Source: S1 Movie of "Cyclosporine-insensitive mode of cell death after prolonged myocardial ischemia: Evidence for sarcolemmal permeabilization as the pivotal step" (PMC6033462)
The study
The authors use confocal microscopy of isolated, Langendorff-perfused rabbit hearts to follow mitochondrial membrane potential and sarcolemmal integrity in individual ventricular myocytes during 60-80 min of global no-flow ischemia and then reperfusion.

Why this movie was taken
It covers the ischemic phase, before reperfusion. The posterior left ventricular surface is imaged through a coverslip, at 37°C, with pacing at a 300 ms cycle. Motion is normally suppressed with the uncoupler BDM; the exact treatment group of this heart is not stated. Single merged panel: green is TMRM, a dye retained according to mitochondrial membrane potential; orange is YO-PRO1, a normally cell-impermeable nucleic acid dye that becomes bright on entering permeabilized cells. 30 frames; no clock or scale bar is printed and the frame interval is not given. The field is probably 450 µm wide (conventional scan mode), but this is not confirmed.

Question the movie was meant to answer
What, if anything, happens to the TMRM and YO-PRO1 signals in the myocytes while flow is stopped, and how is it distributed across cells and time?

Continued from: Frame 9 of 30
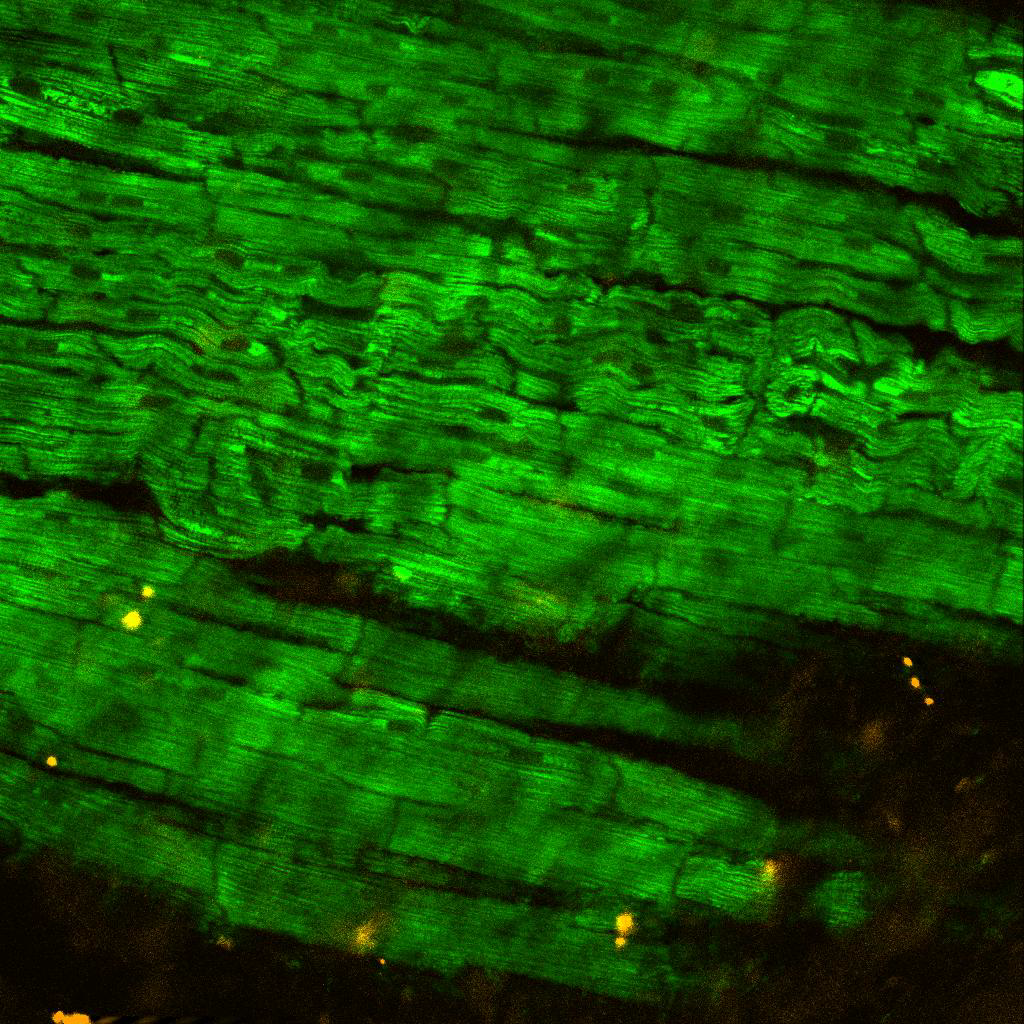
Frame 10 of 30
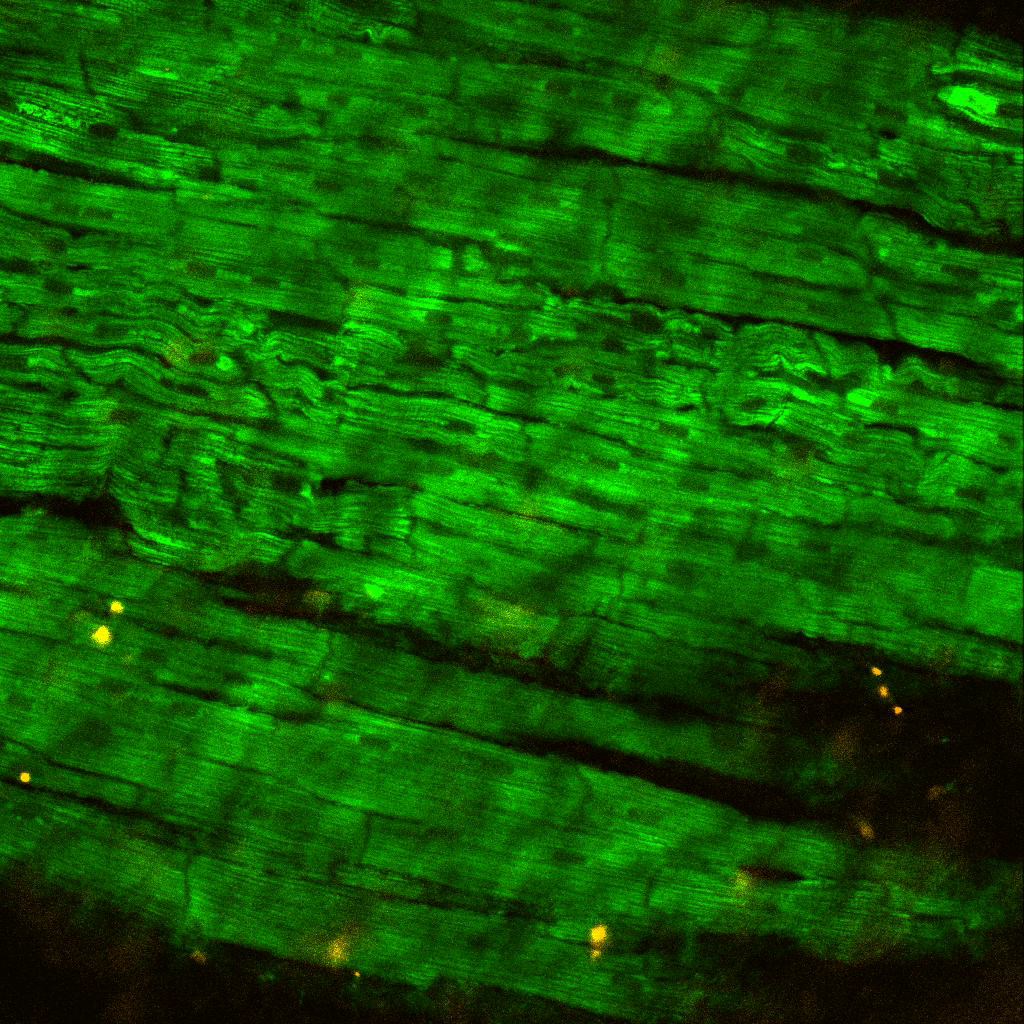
The shortening has nearly stopped, and the myocytes remain polarised and sealed. Attached landmarks across the sheet now shift almost together and keep their spacing along the fibres. Since the first frame the tissue has lost about 11% of its fibre length and holds it without relaxing. A shortening that develops, levels off and persists fits contracture better than a twitch, although elastic recoil to a new resting length could also level off. No cells pull apart.

Mitochondrial rows run straighter through the central myocytes, so the section is still passing below the buckled layer. The lower strand supports this: the TMRM-filled patch that looked isolated beyond its tip is now part of a continuous strand reaching toward the edge of the field. It was therefore probably the top of a deeper myocyte rather than a detached cell.

TMRM is lost from no whole cell, and no myocyte nucleus takes up YO-PRO1. Whatever shortened the muscle, the visible cells still support a mitochondrial potential.

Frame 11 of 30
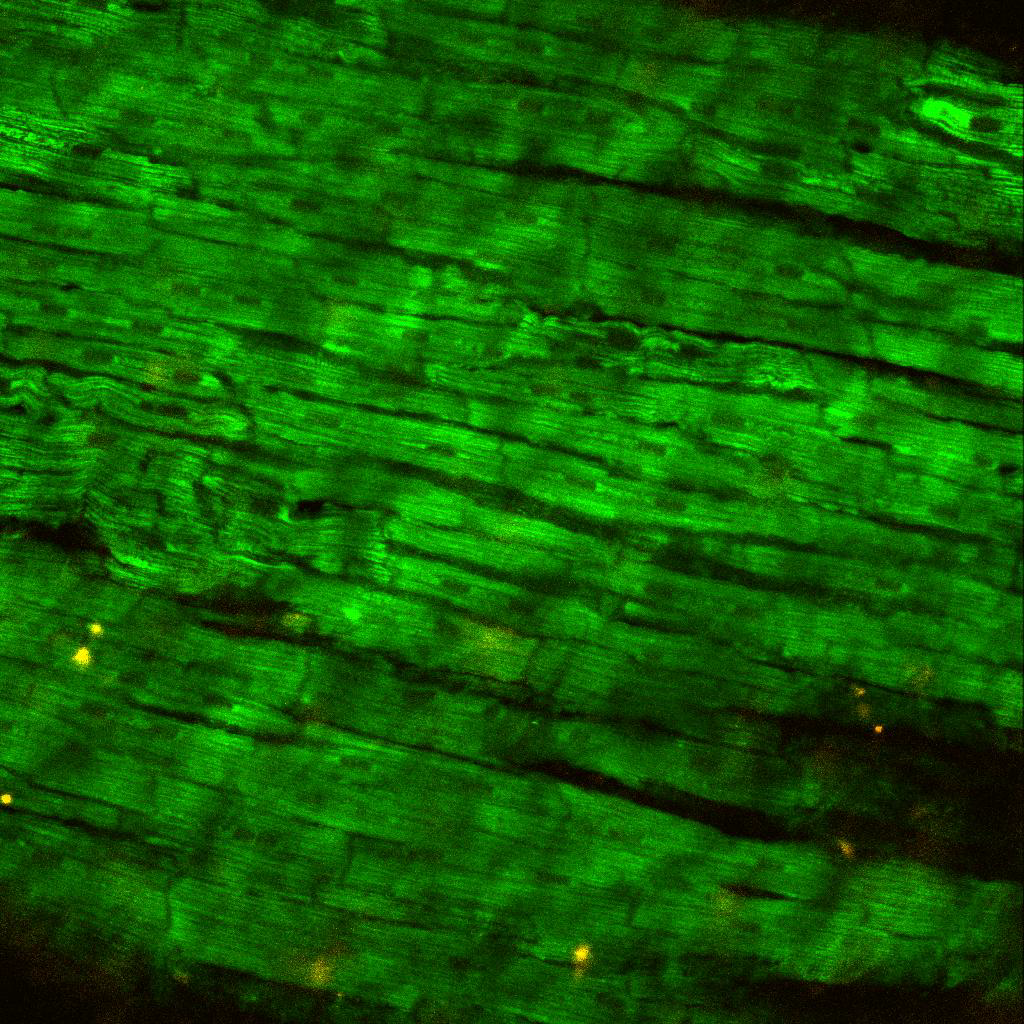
The myocytes stay polarised and sealed, and the section keeps moving into straighter layers. Beneath the upper cleft, most of the curled block gives way to straight mitochondrial rows, leaving only a thin crumpled strip, and the wavy rows to its left also thin out. YO-PRO1-bright landmarks across the lower myocardium keep almost the same spacing along the fibres, so these cells probably weren't stretched straight. The fold beside the large cleft persists, as expected if buckling varies with depth.

Narrow TMRM-poor bands now separate the central strands. They run between cells rather than filling one from junction to junction, so they are probably interstitial or capillary spaces, not depolarised myocytes.

Two of three small YO-PRO1-bright bodies near the right tissue margin fade while the third stays bright, probably because they lie at different depths. The diffuse YO-PRO1 haze above the large cleft is still there without a distinct bright nucleus, so it doesn't establish myocyte permeabilisation.

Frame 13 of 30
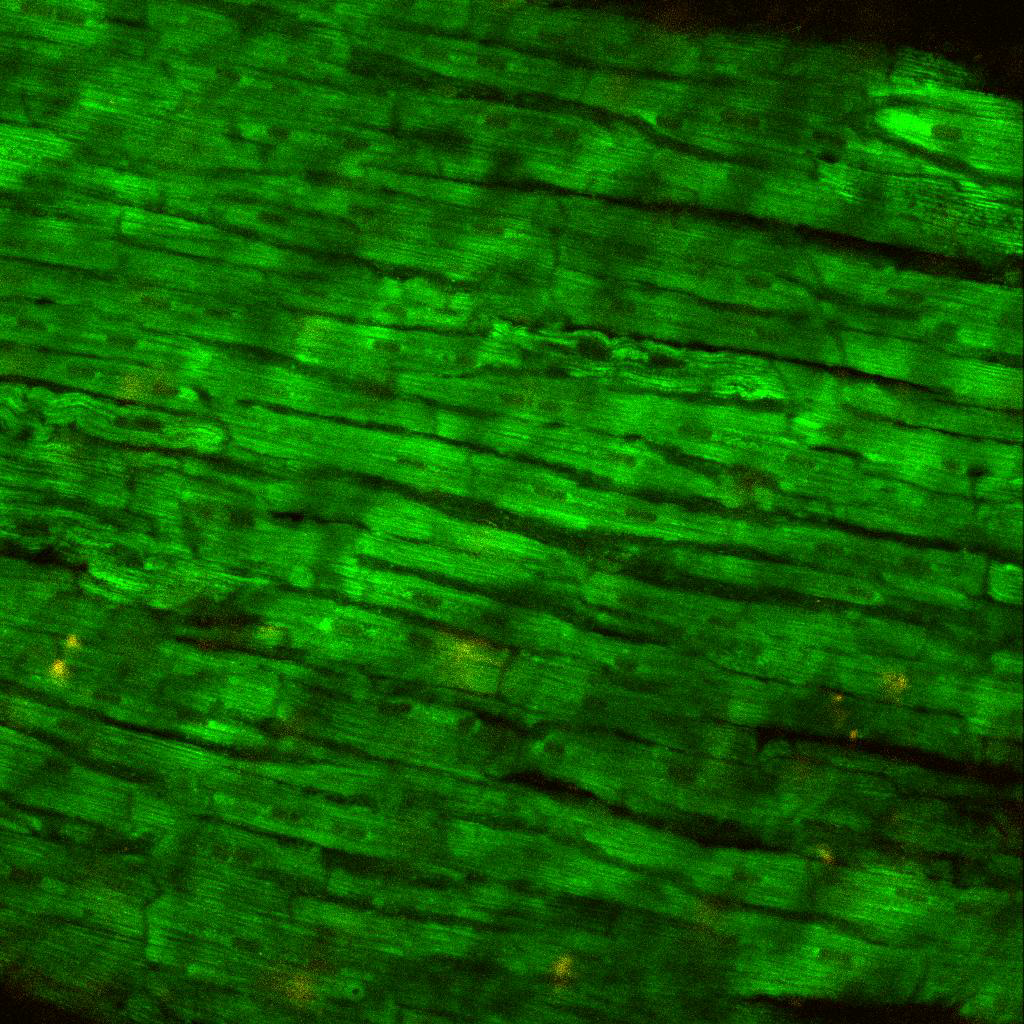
The myocytes remain polarised and sealed, and the section is probably moving deeper into the wall. Dim, TMRM-loaded myocytes now fill much of the formerly dark space beyond the right tissue margin, and the lower left edge fills in too, as expected if the plane cuts further beneath a curved surface. Much of the crumpled block beside the large cleft is replaced by straighter mitochondrial rows, mostly late in the interval. YO-PRO1-bright landmarks hardly change their spacing along the fibres, which again argues against stretching.

Several compact YO-PRO1 bodies dim together while a hazy one near the right margin becomes clearer. Dye loss wouldn't readily explain both, so they probably lie at different depths, many of them nearer the surface.

One diffuse YO-PRO1 patch in the central myocardium strengthens slightly beside an intercalated disc. Yet TMRM-filled rows run through it and no bright nucleus appears, so out-of-focus signal is likelier than myocyte permeabilisation.

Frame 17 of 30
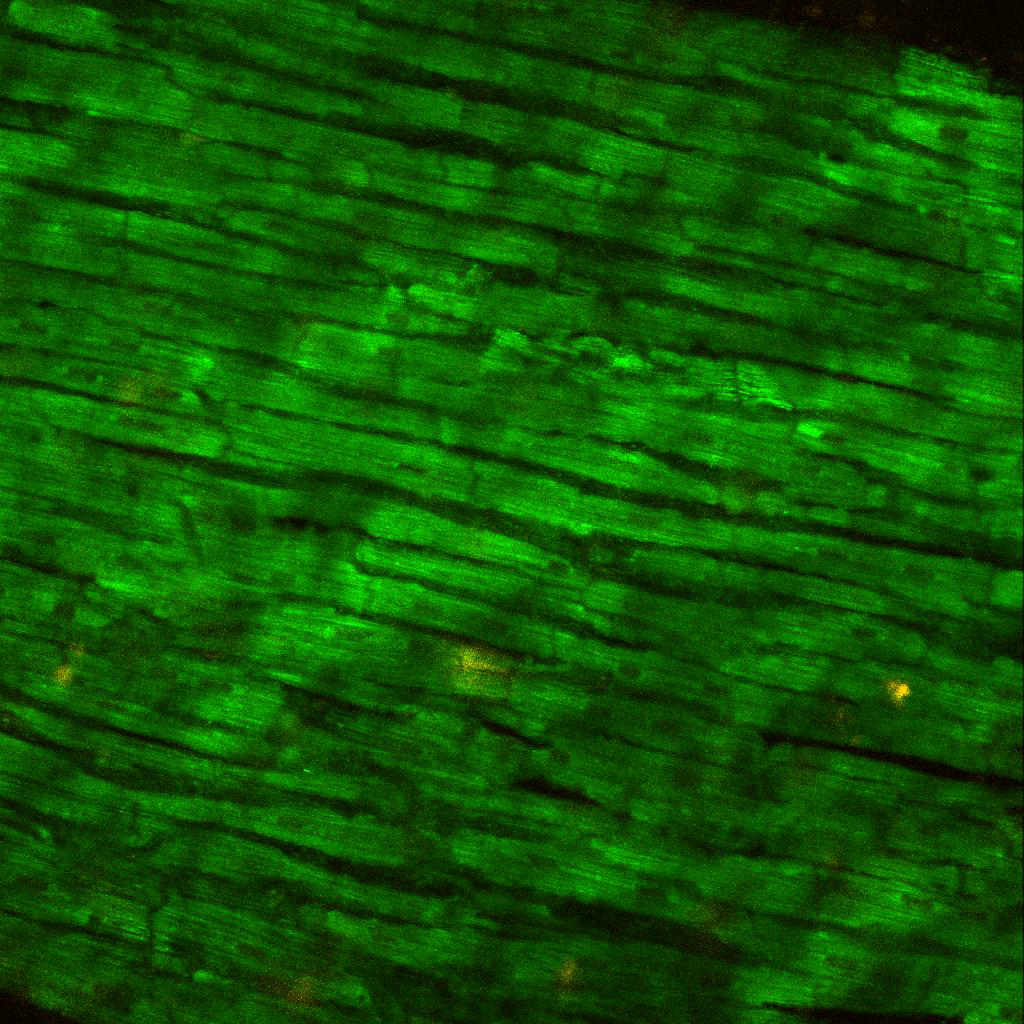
The myocytes are still polarised and sealed as the section continues deeper into the wall. TMRM-filled, straight rows gradually replace most of the crumpled strips on the left, and myocytes close over much of the remaining dark space at the right. Attached YO-PRO1 landmarks keep their spacing, so the shortened length is simply being held.

These straight cells appear truly shorter than the buckled ones. Averaged over this interval, their faint cross-banding repeats about every 1.7 µm, against just under 2 µm in the first frame (if the field is 450 µm wide). That roughly 14% difference matches the earlier tissue shortening, so deeper muscle has probably contracted and folded the surface layer above it. The banding is weak, and these cells' starting length wasn't seen.

TMRM falls by a little over a tenth, and many nuclear outlines lose contrast. Light loss and blur with depth may explain this, although a slow, shared fall in potential can't be excluded. No whole myocyte drops out between its discs.

The hazy YO-PRO1 body near the right margin becomes compact while others fade, favouring focus over fresh dye entry. The central YO-PRO1 patch also sharpens, but TMRM-filled rows still run through it.

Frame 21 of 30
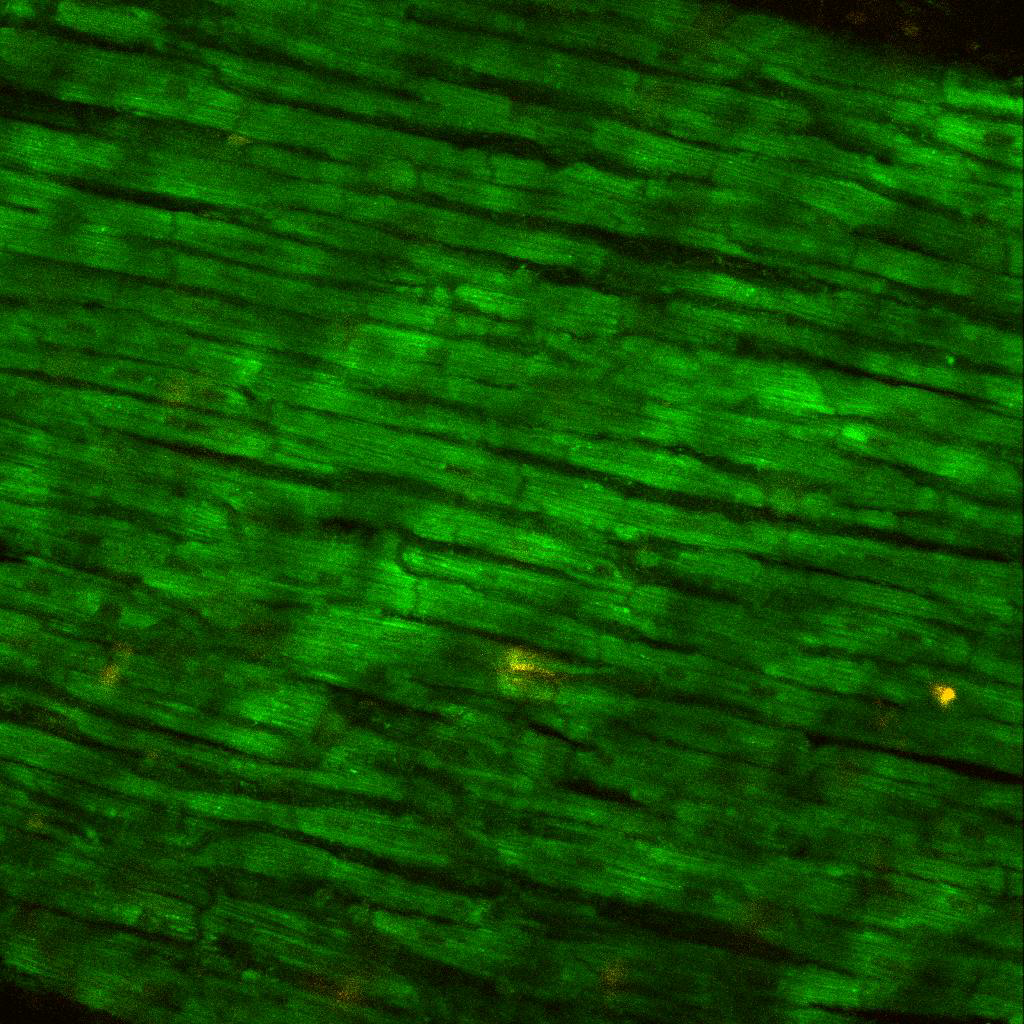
The myocytes remain polarised, and no new sarcolemmal failure is established. The last crumpled strips in the central and right-hand myocardium give way to straight, TMRM-filled mitochondrial rows, most noticeably about midway through the interval. YO-PRO1 landmarks on opposite sides of the sheet keep their spacing, so this again fits a section moving past buckled layers rather than cells stretching.

TMRM weakens slightly again across many strands. Because the loss is shared and no cell darkens between its intercalated discs, greater depth and blur probably contribute, but bleaching or a slow, tissue-wide fall in potential remains possible.

The central YO-PRO1 patch resolves into a brighter streak along the fibres, with a sharp edge near a cell junction. It may be an elongated nucleus in a damaged interstitial or capillary cell, or a permeabilised myocyte just outside the plane. TMRM-filled rows still surround it, and its gradual sharpening while already present favours focus over sudden dye entry.

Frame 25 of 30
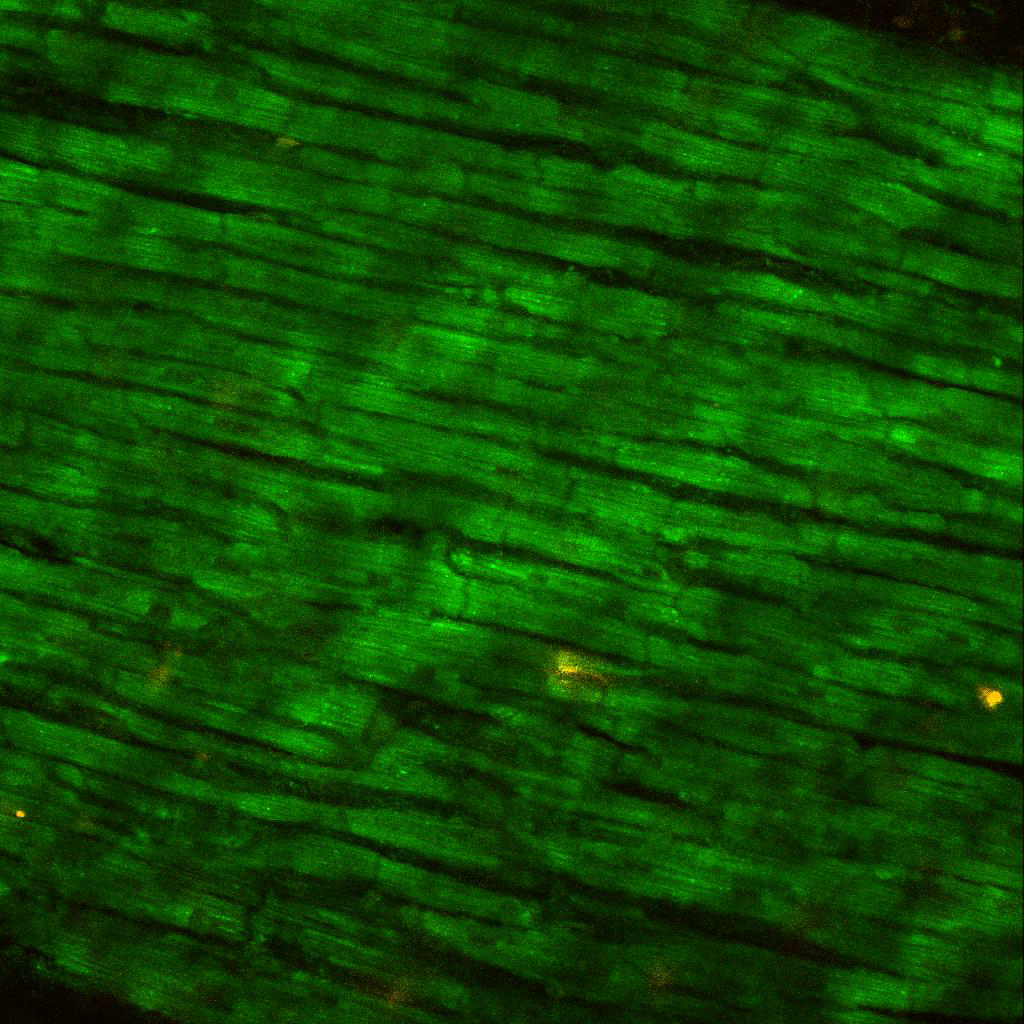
The myocytes still hold a mitochondrial potential, but their shared TMRM signal fades by about another 6%, and a change of depth explains this less well than before. The same intercalated discs, mitochondrial rows and curved cell boundary near the centre stay recognisable while the myocardium slides almost rigidly along the fibres. With the cell layer only slightly changed, bleaching or a slow, tissue-wide fall in potential becomes more plausible, though slight defocus could still contribute. The fading is gradual and no myocyte goes dark between its discs, so it doesn't look like the all-or-none failure of individual cells.

YO-PRO1 landmarks on opposite sides keep nearly the same spacing, so the tissue holds its earlier shortening without clearly adding to it or relaxing. The central YO-PRO1 streak stays beside its junction without clearly spreading into the adjoining myocyte; its identity remains unresolved. The tiny bright body at the lower left was carried in from the field's edge, so it isn't new permeabilisation.

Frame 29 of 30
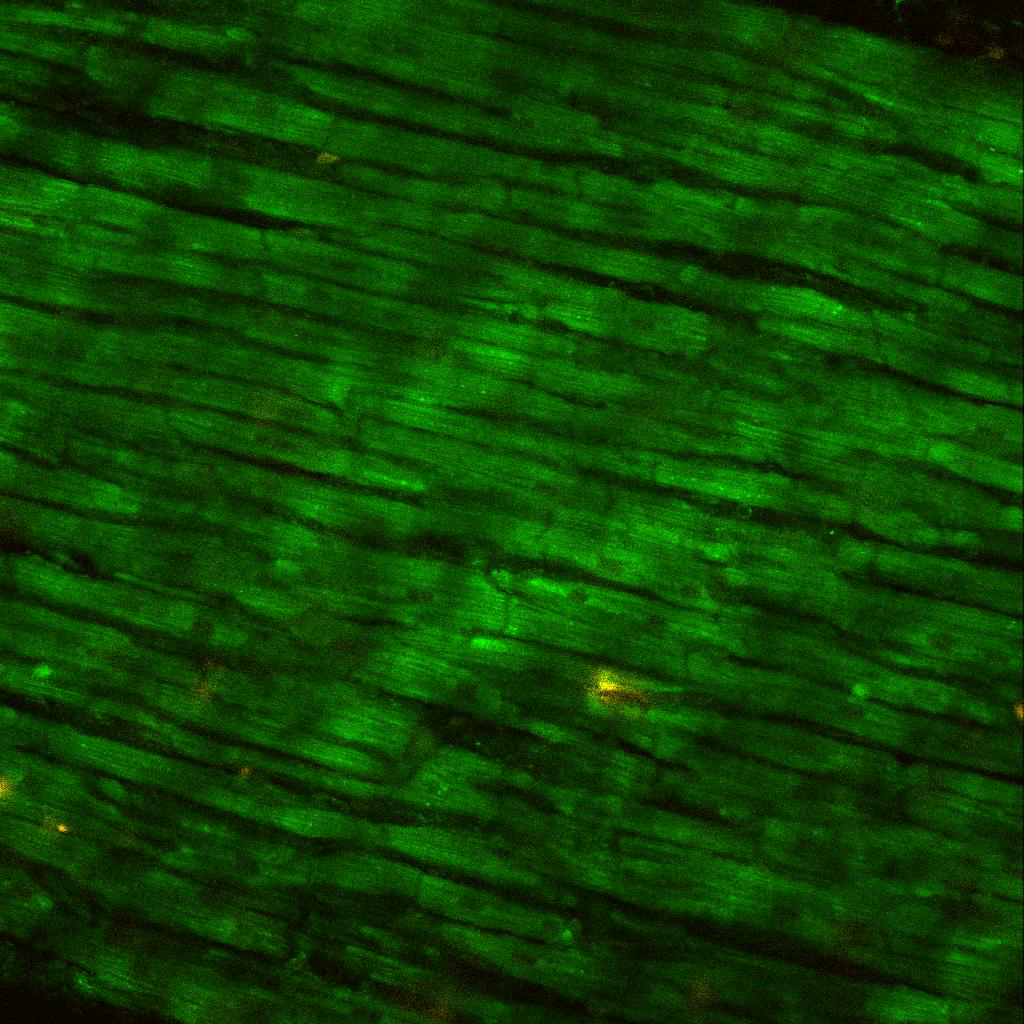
The myocytes remain polarised, and this late in the movie their potential is still not failing cell by cell. Their TMRM signal falls by about another 9%, a little faster than in the previous interval, but the loss is shared: mitochondrial rows persist and no cell goes dark between its discs. Beside the central disc, one narrow TMRM-filled strip steadily strengthens while the curved boundary above it loses definition. This opposing change probably means the plane is still moving slightly, so focus, bleaching and a slow shared fall in potential can't be separated.

The myocardium keeps sliding almost rigidly along the fibres. Matched tissue holds its spacing, so the earlier shortening neither progresses clearly nor relaxes.

The central YO-PRO1 streak gains a brighter core but stays beside its junction, surrounded by haze. A permeabilised nucleus close to the plane is likely, but its cell type is unresolved. The new body at the left edge drifted in, so no fresh myocyte permeabilisation is established.

